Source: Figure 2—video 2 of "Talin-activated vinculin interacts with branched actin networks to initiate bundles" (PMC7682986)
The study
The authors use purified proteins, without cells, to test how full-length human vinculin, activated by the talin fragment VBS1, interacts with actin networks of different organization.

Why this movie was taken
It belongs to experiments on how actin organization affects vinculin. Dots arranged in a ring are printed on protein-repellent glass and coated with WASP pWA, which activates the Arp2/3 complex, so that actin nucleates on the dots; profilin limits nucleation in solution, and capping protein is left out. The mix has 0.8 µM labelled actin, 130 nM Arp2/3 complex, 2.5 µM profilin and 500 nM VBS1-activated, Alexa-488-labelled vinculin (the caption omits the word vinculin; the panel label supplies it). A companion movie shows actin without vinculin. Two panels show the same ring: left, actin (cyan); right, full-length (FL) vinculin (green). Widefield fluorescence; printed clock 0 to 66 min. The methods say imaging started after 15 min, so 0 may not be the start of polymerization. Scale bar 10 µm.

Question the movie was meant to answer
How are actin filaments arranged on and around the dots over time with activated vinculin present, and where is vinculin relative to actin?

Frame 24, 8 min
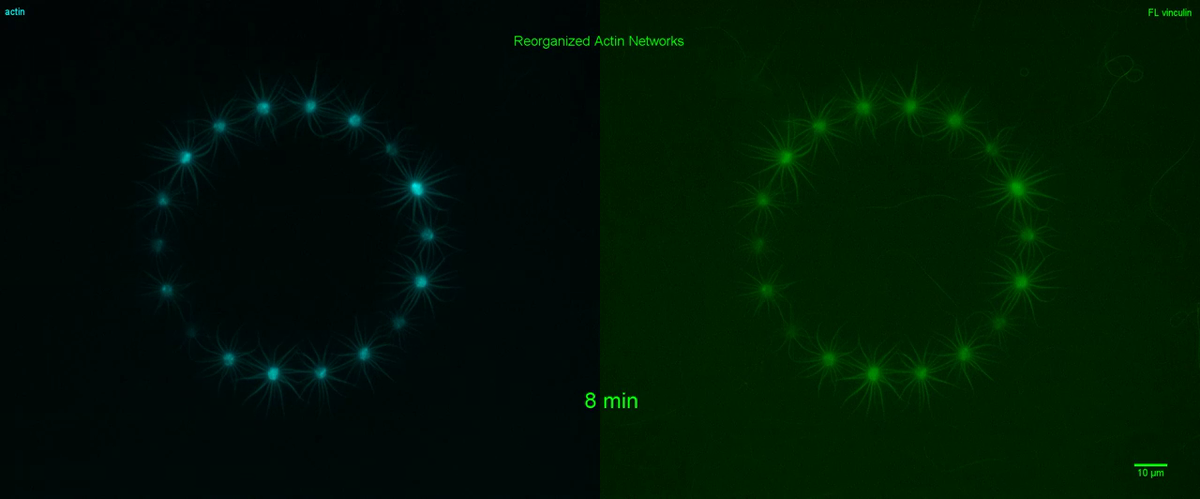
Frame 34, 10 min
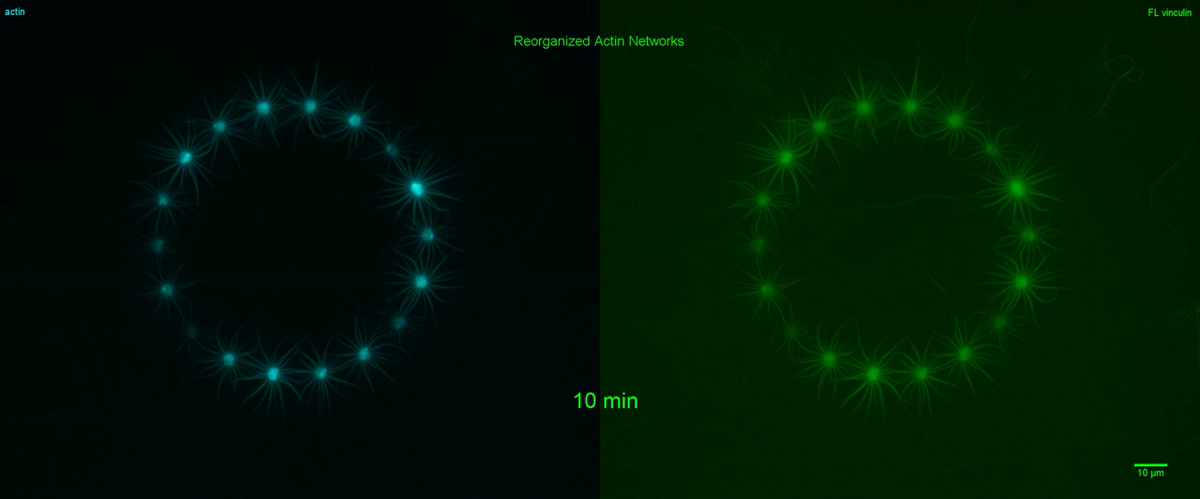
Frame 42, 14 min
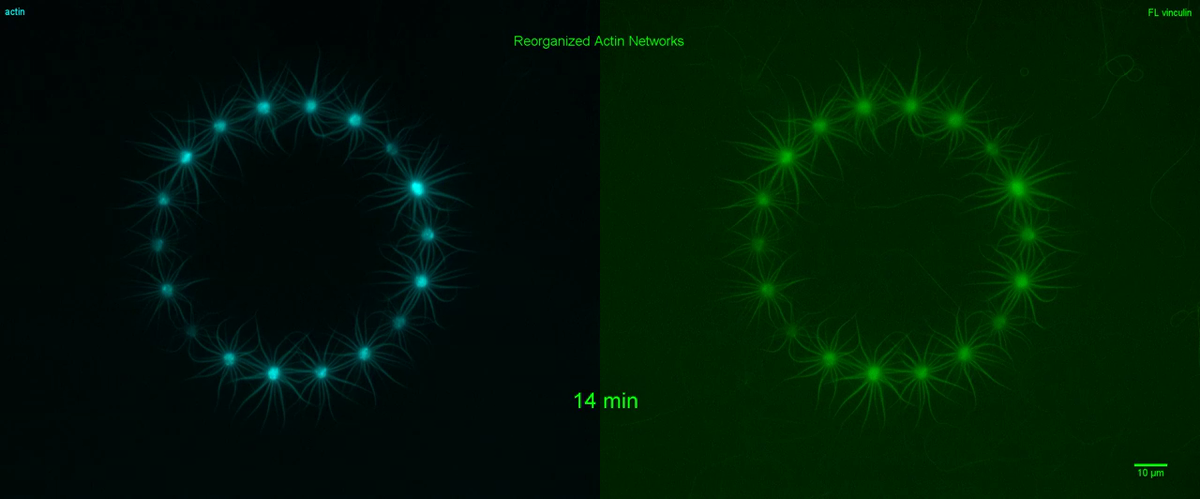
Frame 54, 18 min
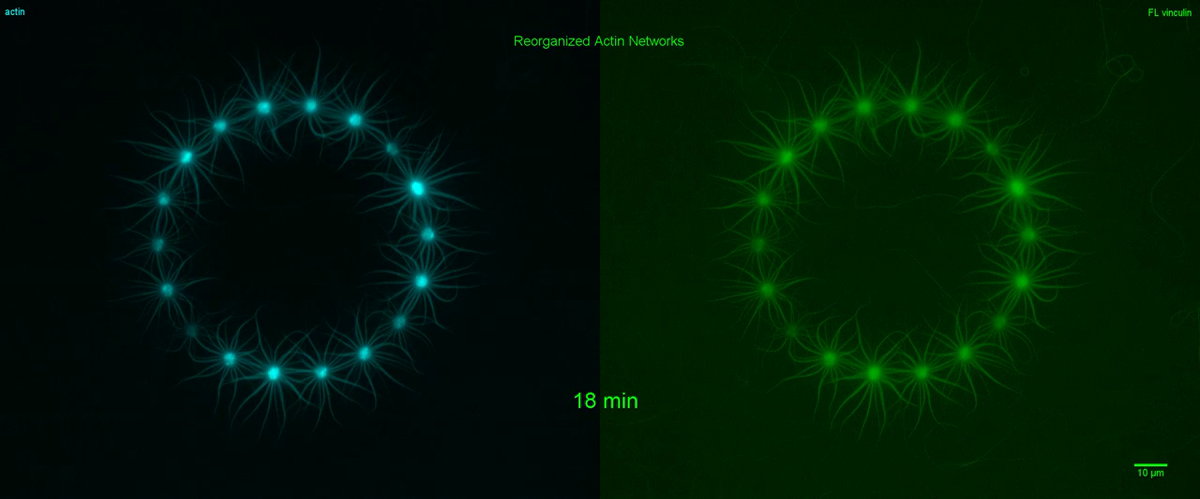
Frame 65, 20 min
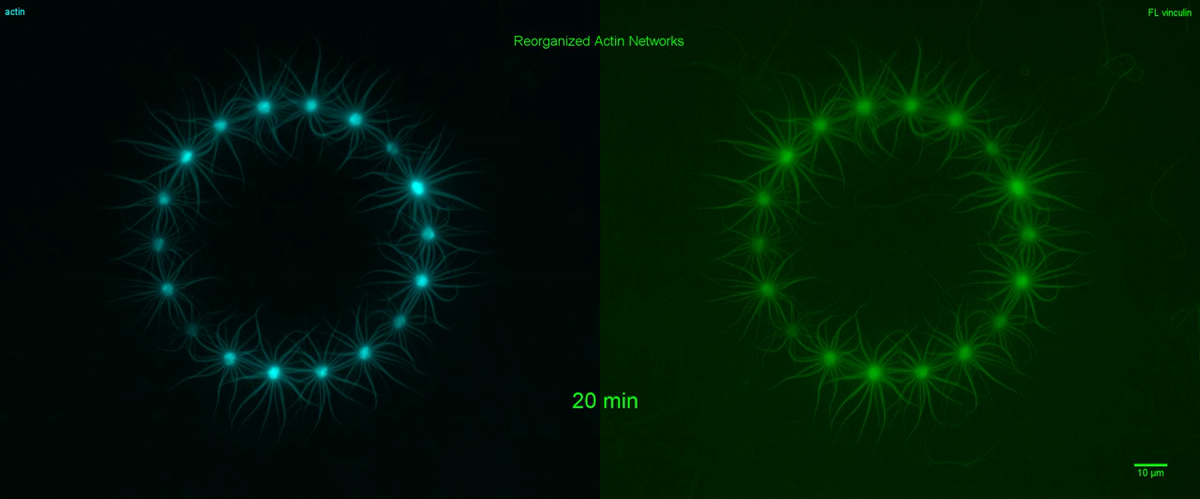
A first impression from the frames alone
A straight vinculin-positive strand precedes visible actin and becomes the bridge between two distant asters. Seen: a faint vinculin strand crosses the upper interior by about 8 min. Actin becomes visible on it only around 34 min. Bundles from both sides then run onto it and form a continuous bundle by 42-46 min, which keeps thickening. Its middle stretch is unusually straight compared with the curved fibres around it, and incoming bundles turn to follow it. Inference: a pre-existing vinculin-coated filament captures or guides growing bundles, so bridge position is set before the asters arrive. A surface line, or actin below the display threshold, could give the same order. Bundles entering from opposite ends could overlap antiparallel, but polarity is not visible.

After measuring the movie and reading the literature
Aster bundles retrace half an earlier thin strand
In one ring, a thin vinculin-coated strand is in place before the actin asters arrive, and later bundles retrace its left half closely; whether vinculin on the strand catches them is untested here, and such catching is already shown in the same paper.

What could not be tested comes first: cause. There is no vinculin mutant, no raw two-colour image, no bleed-through control, no filament polarity and no second usable ring, so 'vinculin captures the bundles' remains an inference.

What is seen is one strand in one ring. It lies across the upper interior by clock 2 min, well above shifted control paths. It is curved and has ends, and does not behave like a camera seam. It keeps its place with the dots. Its right end advances about 1.2 um/min between 2 and 8 min, near the rate expected of an actin barbed end (inference). Other such strands lie in the field.

The order reported, vinculin first and actin at 34 min, is not confirmed for this strand: path-averaged actin is above control from 2 min, though below one grey level. The strand does start poor in actin for its vinculin, and a loop outside the ring shows no measurable actin until about 40 min, by a noisy test. The paper's plot of higher vinculin/actin ratio in sparse actin and its report of no lag between polymerization and decoration make a real vinculin-only phase unlikely. Bleed-through is not excluded.

The retracing holds for the left half: full coverage by an actin ridge at the end, against at most 76% in 177 rotated or mirrored copies, which overlap and are not independent. It was only a third covered at frame 125 and complete by frame 161. The right half is weaker, with a stretch where actin stays low; the main right bundle leaves the track, and one fibre crosses it. The second interior strand is covered more than chance by one measure, but its mean contrast falls to about zero by another, so it is not a repeat. Brightening moves in order from the left at about 0.6 um/min, as fast as the asters' edge; on the other side the order is mixed. Thickening in place therefore remains a serious rival.

The likely principle, catching by vinculin-decorated bundles, is already shown in the same paper under flow, and contact-dependent turning between micropatterns is known (PMC4446331). What is left is the setting: a strand arising in the mix, met by bundles from anchored asters, in one ring.

Verdict: strand and left-half retracing confirmed; vinculin-before-actin not confirmed; guidance plausible but untested. Many rings, raw images with bleed-through controls and a non-bundling vinculin would decide.

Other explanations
1. Thickening in place (growth or branching from the strand, no capture), about 25%, possibly together with the main reading. For: Fig 4-video 3 shows new growth from old bundles; the outside loop also brightens in both channels; on the right side the brightening is not an ordered front. Against: ordered left front at aster speed.
2. Chance overlap or selection, about 10%. For: one chosen strand; right half and frame-125 coverage are within or near controls. Against: left half, 0 of 177 at frames 161 and 197.
3. Vinculin truly arriving before actin, about 5%. For: loop without measurable actin until about 40 min, low actin for given vinculin at first. Against: actin signal on strand 1 from 2 min; higher vinculin/actin ratio in sparse actin (Fig 2D); no lag in TIRF. Bleed-through could mimic the early actin; the loop speaks against strong bleed-through, but that test is noisy.
4. Seam, scratch or codec line, under 2%.
Turning of the incoming bundle because of the strand: cannot tell. It was not measured, and curled fibres are common all round the ring.

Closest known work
Nearest: PMC7682986 (opened; source). Same: pre-existing vinculin-decorated bundles catch new filaments and branched networks. Differs: preassembled bundles and flow; here the strand arises in the mix and bundles grow from anchored dots. What is left as new is only this setting, in one ring.
PMC4446331 (opened): filaments from separate micropatterns change direction on contact and form parallel or antiparallel bundles; fascin favours antiparallel. Differs: no vinculin, and no free pre-existing strand in the passages read.
PMC11532549 (opened): talin-vinculin complexes nucleate, cap and release filaments; de-inhibited vinculin alone does not nucleate. Bears only on the possible origin of strands.
PMC9479110 and PMC7384861: seen in search results only, not opened.

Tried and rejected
Camera seam: row second differences show no line on the outer right; a weak bump on the left outside strip is at rows 210-211, not 206. Codec pinning: y follows dot drift; x drift cannot be tested on a near-horizontal strand. Failed registration of the outer right strands (-11.7 px) not used. 'Actin absent on strand 1' rejected by shifted controls, but the same does not hold for the outside loop. Strand 1 growth to x=361 at 12 min dropped: aster tip contaminates it. 'Two fronts from two asters' dropped: only the left one is ordered over several positions, and a crossing fibre affects x 281-289. Strand 2 as a repeat dropped: two measures conflict. Single-fibre turning toward strands was not measured. First plotting attempt crashed and was rerun.

